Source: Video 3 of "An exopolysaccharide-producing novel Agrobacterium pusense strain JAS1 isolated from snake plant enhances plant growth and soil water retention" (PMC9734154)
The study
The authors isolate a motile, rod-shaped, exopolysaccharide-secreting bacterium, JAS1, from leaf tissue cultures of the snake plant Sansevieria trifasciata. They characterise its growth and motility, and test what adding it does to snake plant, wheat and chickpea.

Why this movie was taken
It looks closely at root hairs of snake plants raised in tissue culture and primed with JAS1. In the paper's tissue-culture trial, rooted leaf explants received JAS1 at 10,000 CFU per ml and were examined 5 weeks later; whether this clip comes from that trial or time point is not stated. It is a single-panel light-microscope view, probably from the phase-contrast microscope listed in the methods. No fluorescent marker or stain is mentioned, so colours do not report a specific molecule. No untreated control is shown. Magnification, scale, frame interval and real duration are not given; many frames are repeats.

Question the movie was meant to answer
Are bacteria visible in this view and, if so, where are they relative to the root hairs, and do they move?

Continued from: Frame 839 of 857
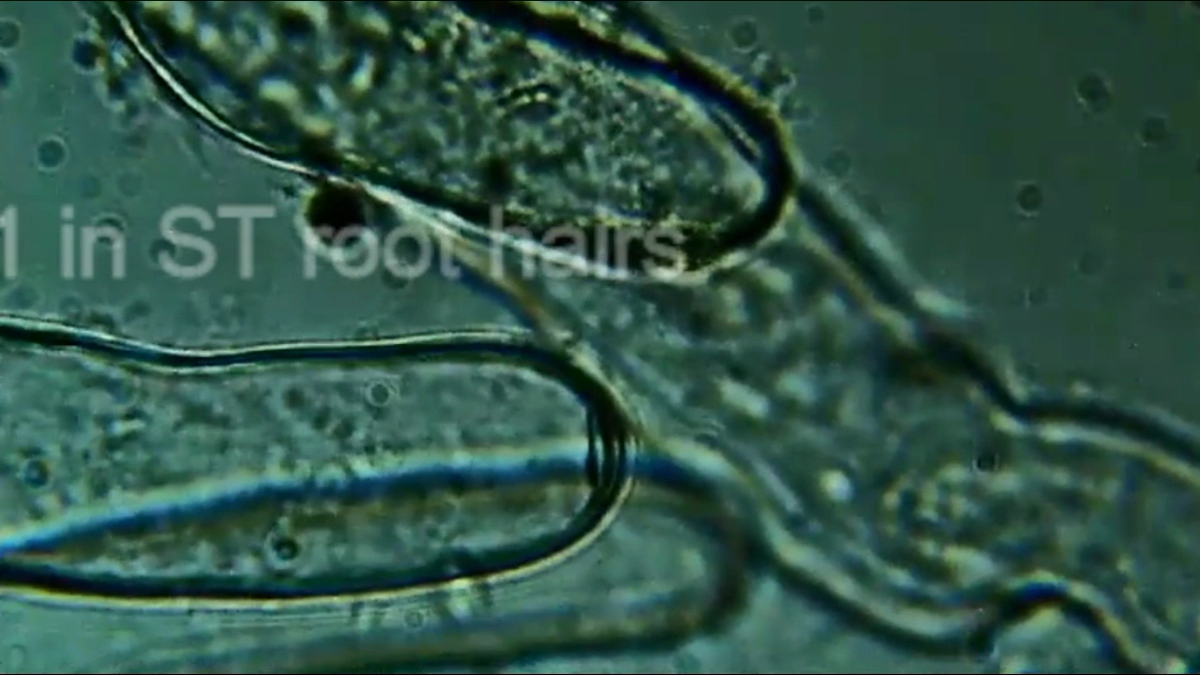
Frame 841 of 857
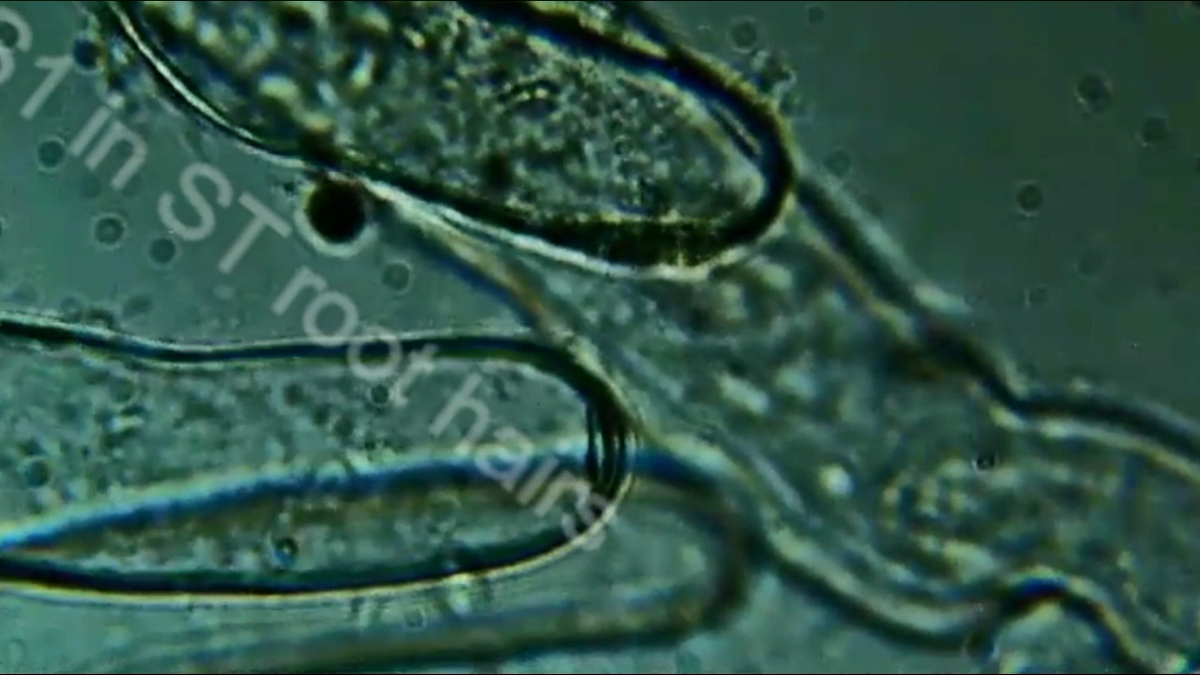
The root hairs make one more small passive shift together toward the upper hair's side, without changing shape, while the ringed spots stay fixed. The granules packed in the upper hair, the grains in the middle hair and the cluster at the middle hair's lower wall are carried along. A single image step cannot show whether cytoplasmic streaming has stopped or whether JAS1 is motile.

The last sliver of the dark body disappears from the border at the same moment. It was already leaving there, so it has most probably been carried out of view by the same slight movement of fluid and tissue. As the title turns, it uncovers fluid between the upper and middle hairs, where only the ringed spots remain. Nothing new bears on whether the body was a JAS1 cell, or on bacterial entry into the hairs.

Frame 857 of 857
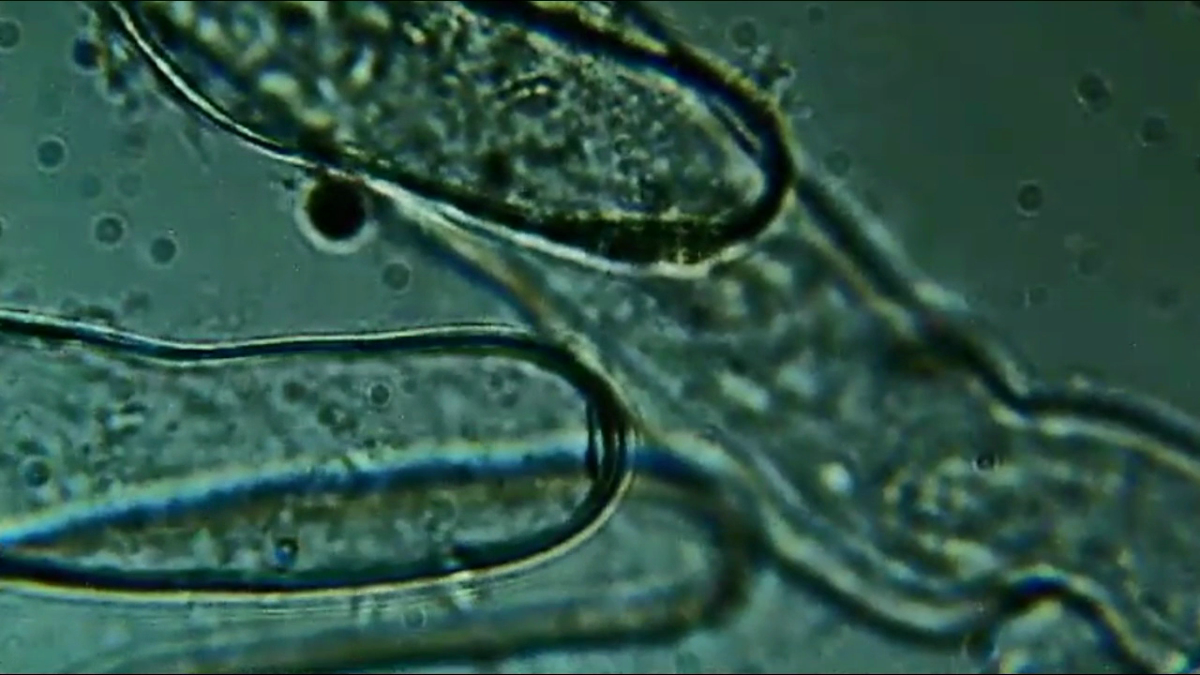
The root hairs keep their shapes and shift only very slightly more toward the upper hair's side, but the middle hair's wall changes contrast midway, with its bright borders sharpening, probably through a slight change of focus. The dark grains near the fixed ring change their spacing and sharpness within the middle hair without travelling along it; local jiggling would fit, but so would the focus change.

With the title gone, the fluid between the upper and middle hairs shows only the fixed ringed spots, so the drifting body has left the view. The cluster remains at the middle hair's lower wall, now smaller and dimmer.

Overall, the movie shows grains confined to the middle hair that jiggle without streaming, a loose cluster that moves between two resting places, and bodies outside the middle hair that drift as the tissue is disturbed. Sticky or weakly moving JAS1 would fit, but neither its identity, active swimming nor entry into the hairs is shown.

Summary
Root hairs are single-cell outgrowths that absorb water and release exudates; in other plants, these attract motile soil bacteria that can stick to the wall. Here the hairs kept their shapes and showed no tip growth, though real duration is unknown and new images arrive only about every seven frames. Small grains in the middle hair jiggled from frame 79 onward without streaming or directed paths. This stirring stopped at the hair's wall; the packed granules of the upper hair were nearly still. Grains near a fixed ring and a bright elongated body moved with the middle hair when it shifted (441, 647), the elongated body also at 673.

Outside, one loose cluster probably made most of the moves. It overlay the lowest hair's edge from the start, left at 385, reached the middle hair's wall by 393–399, and was back over the lowest hair's edge by about 593. From about 681 it moved again, and lay at the middle hair's wall from about 793 to the end. A dark body crossed open fluid (693–839), turning back once, slowing and speeding up, then left the view by 841. The hairs were shifted passively several times, most strongly between 611 and 673; fixed ringed spots were not cell contents.

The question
The movie answers this partly. Small bodies consistent with bacteria are visible, but none can be identified as JAS1. In the authors' film of free-swimming JAS1, many short dark rods are plain; no such population appears in the fluid here, though magnification may differ. Bodies do move. Grains within the middle hair's outline jiggle in place, and their confinement by its wall makes a position inside the hair more likely than not, but organelles would do the same. Other work reports bacteria in root cells mostly as round, wall-less forms (PMC6164190), so absence of rods does not exclude them. Outside, the cluster and drifting bodies move farther. The dark body's turns matched those of the hairs and of a second, bright body (707–813), so currents explain it better than swimming. The caption's claim that JAS1 is in the hairs is therefore possible but not demonstrated, and priming cannot be credited without an untreated control.

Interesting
1. The cluster moved between two resting places and back again (385–399, 549–593, 681–793) while staying together. Bacteria in exopolysaccharide, or debris on a flexible tether, could do this; its sharpness against the blurred lowest hair suggests it only overlaps that hair. In *Agrobacterium*, adhesion by the polar polysaccharide appears irreversible (PMC4046570), so this contact is looser. Moderate confidence that it is one clump, low in bacterial identity. Test with tagged JAS1, a polysaccharide stain and exopolysaccharide-deficient mutants.

2. Grains jiggled only within the middle hair (79–295, 473–541), while the upper hair's packed granules, with a dark wall patch, stayed put. The middle hair may have stopped streaming or died, leaving organelles or bacteria in Brownian motion; sparse sampling could hide fast streaming. High confidence in the contrast, low in its cause. Test with viability dyes, known-interval imaging, confocal sections, non-motile or killed JAS1 and untreated hairs.

3. Two separate bodies and the hairs reversed together (707–721) and sped up together (801–813). Flow under the coverslip would do this, so travel alone is weak evidence of swimming. Moderate to high confidence. Test with inert beads in the same mount and killed JAS1.

